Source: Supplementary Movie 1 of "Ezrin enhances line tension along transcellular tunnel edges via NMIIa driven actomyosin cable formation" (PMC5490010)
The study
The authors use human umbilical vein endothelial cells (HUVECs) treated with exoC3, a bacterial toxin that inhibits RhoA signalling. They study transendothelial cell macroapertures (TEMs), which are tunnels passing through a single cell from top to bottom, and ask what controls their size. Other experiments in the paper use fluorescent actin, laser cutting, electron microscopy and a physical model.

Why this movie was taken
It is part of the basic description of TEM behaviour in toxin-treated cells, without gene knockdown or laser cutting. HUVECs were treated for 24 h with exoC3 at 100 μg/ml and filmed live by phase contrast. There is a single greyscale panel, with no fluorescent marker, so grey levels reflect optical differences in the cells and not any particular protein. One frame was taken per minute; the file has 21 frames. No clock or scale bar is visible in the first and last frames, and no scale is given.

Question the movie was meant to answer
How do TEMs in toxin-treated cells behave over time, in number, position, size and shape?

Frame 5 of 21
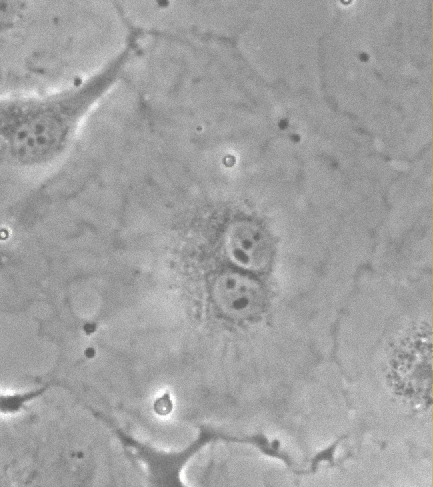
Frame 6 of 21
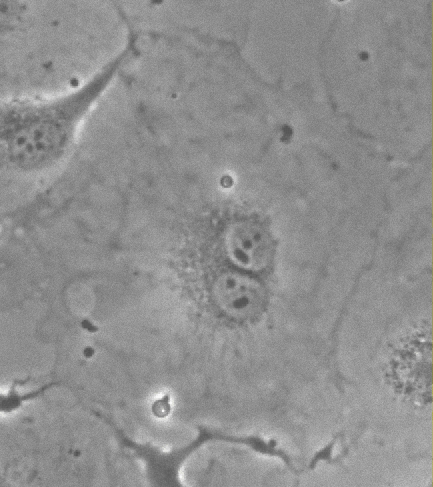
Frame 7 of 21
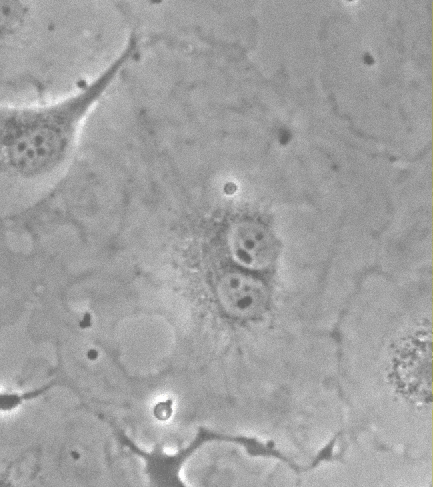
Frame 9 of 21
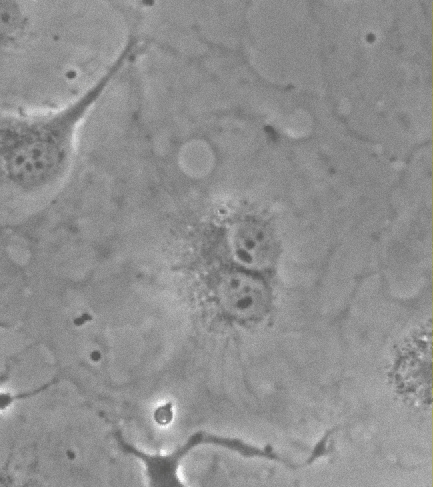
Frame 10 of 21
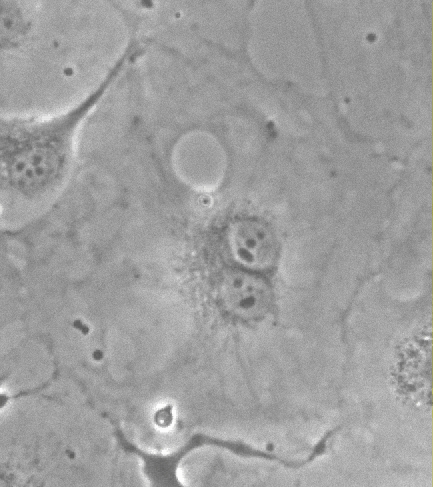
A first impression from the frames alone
Tunnels seem to hand over: a new opening appears as an earlier one starts to fill. Seen: the left opening (frames 5-6) is nearly gone when the larger one beside the lower nucleus appears (7). That one loses most of its contrast when openings above the nuclei and at the granules are present (9). The granule-side tunnel appears at 13, just as the far rim of the large tunnel fades. Inference: an open hole may relax tension across the whole sheet and suppress other openings, and refilling may restore tension and permit the next one far away. A cell-wide tension budget would then set timing and number, while local weakness sets position. Two openings coexist in frame 9, and no opening follows the last closure by frame 21, so the coupling is at best partial, and chance is not excluded with about five events.

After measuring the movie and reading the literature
Tunnels open in turn, but without clear coupling
In one toxin-treated endothelial cell all four later holes opened within a minute of an earlier hole starting to refill, but five holes filmed once a minute cannot tell this from chance, and in another, myosin-depleted cell five of six closely timed holes opened while others were still unfilled.

RhoA-inhibited endothelial cells spread thin and open holes straight through themselves. The first reader saw, in one cell, new holes appearing as older ones refilled, and proposed a cell-wide tension budget. Tension was not measured in any movie and only one control cell exists, so that mechanism cannot be tested directly here.

The openings are real. After registration and local background removal, hole A is present at frames 5-6, B at 7, a faint patch D at 8, C at 9 and E at 13. C grows from 1114 to 7241 px over frames 9-12. A has shrunk to a crescent when B appears, and C has begun to fill when E appears.

The hand-over rule is weaker than it looks. C opens while D is growing, and E opens about 1 px from the rim of C, which is still largely open. No hole opens in hole-free frames 1-4 or after the last closure. All 4 of 4 later holes open within a frame of a neighbour's fill start, but random timing gives 2.3-2.9 (P 0.12-0.36). Exact-frame matching is closer, 3 of 4, P 0.055-0.15, but moving one fill start by a frame gives P 0.26-0.45. Leaving out faint D, 0 of 3 later holes open beside an unfilled one, as suppression would predict, against 0.95 by chance (P=0.31). Five events cannot decide.

Two other movies are informative, and they split. In an ezrin-depleted cell a second tunnel opens just as a giant one finishes refilling, which fits. In a myosin-II-depleted cell nothing opens for about six minutes beside one tunnel, which also fits; then six open within 15 frames of 10 s, 5 of 6 while others are unfilled or widening. In that cell an open hole did not block the next. The burst looks clustered, but I noticed it before testing it, and depletion may have changed any coupling.

The paper draws the opposite conclusion from this same movie: tension fading is 'fairly local, given that other TEMs continue to form in the cell', repeated to the reviewers. E's first-minute growth, similar to C's, agrees, in one pair. Figures 1-5 show no opening-time plot. The nearest other paper, PMC10959525, models tunnels sharing one tension to predict size and states that nucleation of a second tunnel is not calculated.

Seen: successive and overlapping openings. Untested: whether tension sets their timing, and over what distance. The sequence is real, chance explains it adequately, and the shared-tension idea is already in print. What remains is an onset-time test in many control cells at intervals of seconds.

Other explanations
1. Cell-wide tension budget suppressing new openings until refilling (first reader), about 15%. For: A to B, C to E; 0 of 3 clear follow-ons during an unfilled tunnel if D is discarded (P=0.31); Movie 8 (1 of 1); Movie 6's quiet period, frames 27-64, with one open tunnel. Against: C with D; E touching half-open C; Movie 6, 5 of 6; no opening in hole-free frames 1-4 and 19-21.
2. Additive tension relaxation that limits size rather than opening time (as modelled in PMC10959525), about 10%; compatible with the best explanation. For: neighbours deform each other (Movie 6 pairs). Against: E's early growth not visibly slowed (one pair). Size effect not tested.
3. Positive coupling or a permissive cell state that clusters openings, about 8%. For: Movie 6, six onsets in 15 of 181 frames, P about 0.0002 (7 events) or 0.001 (9 events) against uniform timing. Against: one knockdown cell, burst chosen after seeing it, manual onsets; slow change in cell state would do the same.
4. Imaging artefact, about 2%: openings survive registration and local contrast. Focus could shift a fill start by a frame, which alone changes P; D is faint.

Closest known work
Nearest: PMC10959525 (opened, keyword passages; eLife 2024, caveolin-1). Same: N simultaneous TEMs share an additively relaxing membrane tension, i.e. a tension budget, used to predict TEM size. Differs: it says this is less appropriate for the likelihood of nucleating a second TEM (calculation 'not performed here') because relaxation may not be felt at distant membrane; no hand-over timing in the passages read. Left as new: only an onset-time test, which this movie is too small to provide.
PMC5490010 (opened; source): same movie; reports coexisting and successive TEMs and infers local tension fading; no event timing statistics.
PMC12657936 (opened, keyword passages): adherent cells sustain membrane tension gradients through actin and adhesion; makes local relaxation plausible; no tunnels.
PMC11580022 (abstract only): tension spreads fast or slowly by cell type; no tunnels.
Gonzalez-Rodriguez 2012 and Tsai 2022: known only through citations in opened papers, not read.

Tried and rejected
- Whole-frame brightness: varies between frames; replaced by local contrast.
- Fixed-region intensity or texture as an automatic open/closed call: follows A, C and E onsets, weak for B (peak +3.5), confused by granules at D. Stages were read from crops, by me, not blind.
- Rim tracing is imperfect for B at frame 8 and E at 15.
- Random-timing test varied for tolerance, D and C's fill start: P 0.055-0.45; not significant, low power, so not evidence of independence.
- Burst test in Movie 6: post hoc, one cell, manual onsets.
- Movies 2 and 4: crops too small.
- First script failed on an import. Searches 26, 30, 31 gave no further TEM timing paper; 27 gave tension-propagation leads only.

